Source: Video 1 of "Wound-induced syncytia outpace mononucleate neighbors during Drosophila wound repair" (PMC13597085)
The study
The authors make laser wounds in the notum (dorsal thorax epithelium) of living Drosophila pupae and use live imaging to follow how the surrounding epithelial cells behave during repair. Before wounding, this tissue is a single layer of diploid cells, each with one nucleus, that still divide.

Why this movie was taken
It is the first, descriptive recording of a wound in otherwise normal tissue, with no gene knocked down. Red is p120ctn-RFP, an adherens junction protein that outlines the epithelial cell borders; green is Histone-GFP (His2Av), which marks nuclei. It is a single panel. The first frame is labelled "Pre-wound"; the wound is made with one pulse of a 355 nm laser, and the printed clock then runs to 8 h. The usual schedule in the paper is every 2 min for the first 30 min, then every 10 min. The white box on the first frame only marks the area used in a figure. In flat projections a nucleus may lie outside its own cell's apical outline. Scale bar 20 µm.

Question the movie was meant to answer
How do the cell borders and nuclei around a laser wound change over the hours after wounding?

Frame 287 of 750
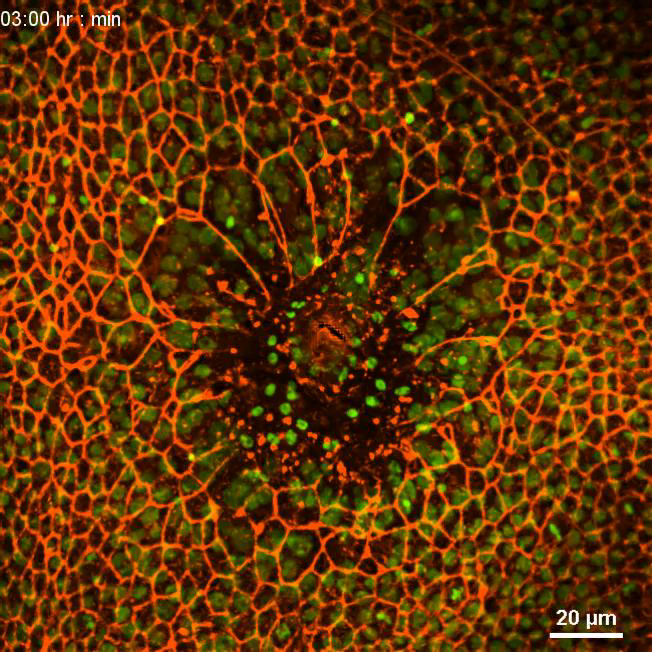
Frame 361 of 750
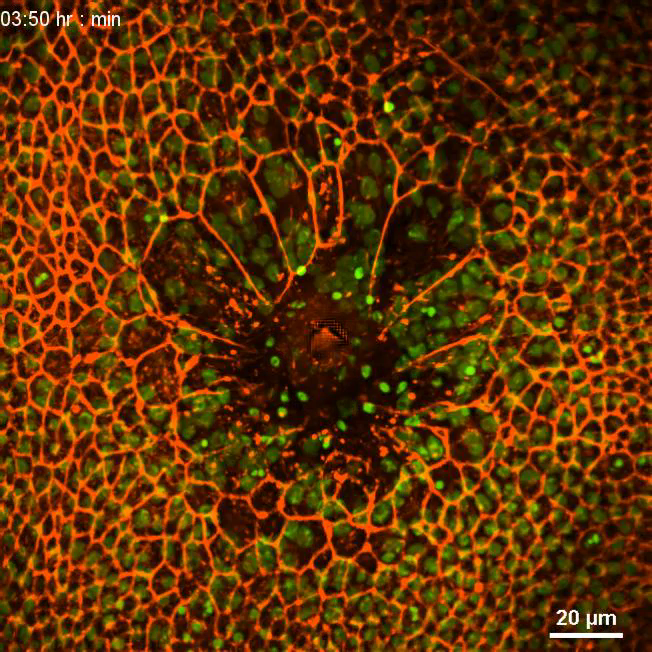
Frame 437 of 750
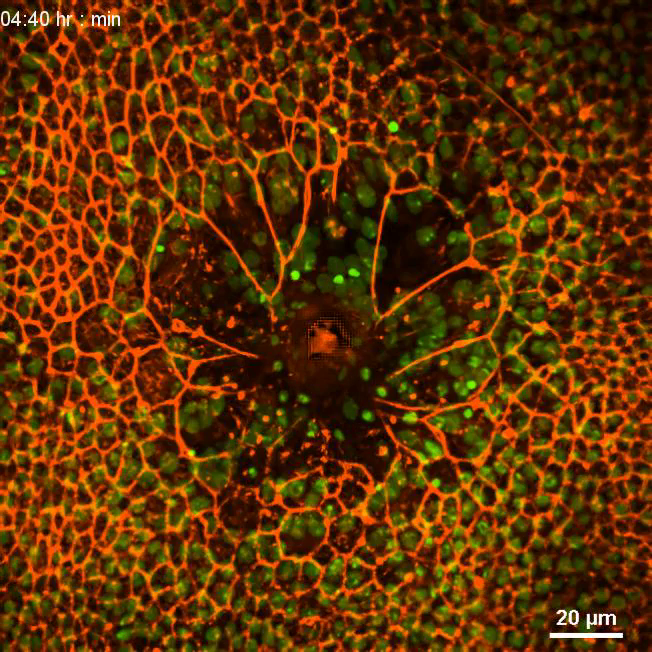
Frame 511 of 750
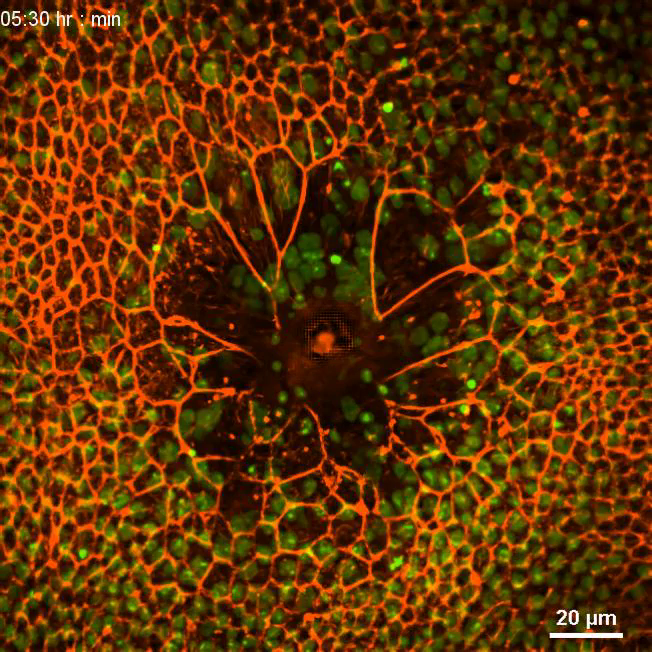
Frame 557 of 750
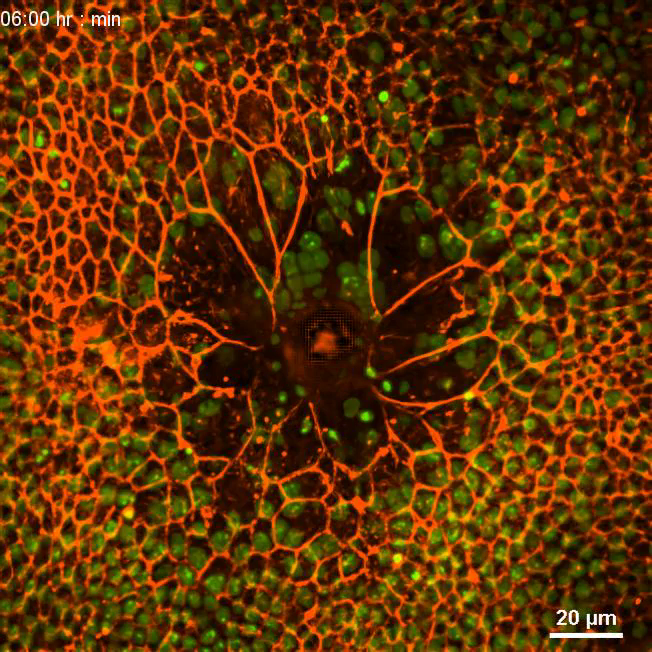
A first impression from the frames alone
A small cell is cut off from the wound margin, then apparently absorbed by the larger unit that passed it. Seen: the narrow cell's inner end closes off behind the front by about 3:50, with a larger unit spreading ahead of it. One side then opens, leaving a stub and a p120ctn clump by 4:40, and these are gone by 5:30. Inference: larger pooled units outpace smaller cells, displace them from the leading edge and later take in their contents. Fusion could then remove cells from the margin without extrusion or slow neighbour exchange.

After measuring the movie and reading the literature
Squeezed-out wound-edge cell later merges with its neighbour
In one fly wound, one narrow cell was pinched off the wound edge by its two neighbours at about two and a half hours, shrank, and about an hour and a half later lost its border with one of them and probably merged with it.

Several tests this claim needs could not be run: there is no cytoplasmic label to show mixing, no depth information to exclude extrusion, no leading-edge marker, and no movie with fusion blocked. What follows is one cell in one wound.

The sequence the first reader saw is real, with an earlier start. At 2:10 the narrow cell's two radial borders are open to the wound; by 2:30 they meet and its neighbours touch in front of it. Until 4:00 its inner end moves back from 17 to 26.5 um from the wound centre, and from 3:10 its apex shrinks from about 165 to 96 um2. From 4:10 it opens at the inner right corner. With a search window that follows the tissue, the right border falls from a contrast of 175 at 4:00 to 63 at 4:40 and 14 at 5:10, while the left border brightens from 147 to 198. Bleaching, focus or drift do not explain that.

The likely meaning is fusion with the right-hand syncytium, because in this tissue cytoplasmic mixing preceded border breakdown in all 11 cases the authors examined. The nucleus is weaker evidence than I would like. A textured, uncondensed nucleus moves to the opening, but it cannot be followed securely from 3:40 to 4:20 and is not at its place at 5:10. Extrusion is unlikely, not excluded.

Two inferences of the reader are not supported here. Margin contact was lost by neighbour exchange about an hour and a half before visible fusion, so visible fusion did not spare that exchange; hidden earlier mixing remains possible. And outpacing is not shown: one neighbouring tip advanced 1.6 um and the shared vertex moved back. The cell is also not small, being larger than 63 of 68 segmented cells around it.

The source paper already states the general case: syncytia displace all unfused cells from the margin, shrinking cells join syncytia, fusion continues past 300 minutes, and 17-41% of margin losses are by radial fusion. Its excluded cells in Fig 5B,C partly persist behind the edge. Figure images were not available. Larval work inferred late joining of peripheral cells from fixed tissue. What I did not find is one unit first excluded and then taken in.

It is not shown to be general. Of two excluded cells followed here, one opened and one simply closed up; no other clear case was seen in the lower right sector, and none of three companion movies shows the sequence. I rate it a single example of known processes with a small detail in their order.

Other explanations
(a) Extrusion or death with closure by neighbours (0.1). For: apex shrinks, p120ctn clumps, nucleus not found at its place at 5:10. Against: the outline opens along one side rather than constricting to a point, the left border persists and brightens, and no condensed nucleus is seen inside the cell. Not excluded in a flat projection.
(b) Apical-shrinking fusion only (0.07). For: 42% area loss and lateral nuclear shift, as in the paper's second fusion mode. Against: the right border breaks while the cell is still about 96 um2. A mixture of both modes is possible.
(c) Cytoplasm already shared before exclusion, the late event being junction clean-up (about 0.3, compatible with the main explanation). For: mixing precedes border loss by more than 10 min and apical shrinking by an hour or more in the paper. Untestable here.
(d) Focus, bleaching, drift or splice artefact (0.03). Against: left border in the same frames brightens; loss persists with a window that follows the strand; the change is progressive over six timepoints.

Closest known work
PMC13597085 (opened): nearest; same movie, same displacement and fusion claims. Left as new: only the order of the two fates in one cell. PMC479041, Galko and Krasnow 2004 (opened): larval epidermis; peripheral cells, possibly satellite syncytia, inferred to fuse later with the central syncytium, and a partly degraded radial membrane domain seen inside one. Same: late joining. Differs: fixed tissue, no exclusion from the margin first. PMC7860123 (abstract only): adult wound syncytium by fusion and endoreplication. PMC10943363 (abstract only): nuclear ploidy rises near notum wounds. PMC10327115, preprint of the source paper: not in the open collection.

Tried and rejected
Nuclear count of the narrow cell: ambiguous because of debris, border bleed-through and bright dead nuclei. Continuous nuclear track: broken at 3:40-4:20 and lost at 5:10. Founder cells: borders are jumbled at 0:20-1:00, not assignable. Area before 3:10 and after 4:00: flood fill leaks. Automatic width of the left sliver: too noisy. Front speed comparison: no leading-edge marker, tips hand-read, and the readings do not favour outpacing. More cases in the lower right sector: none clear.

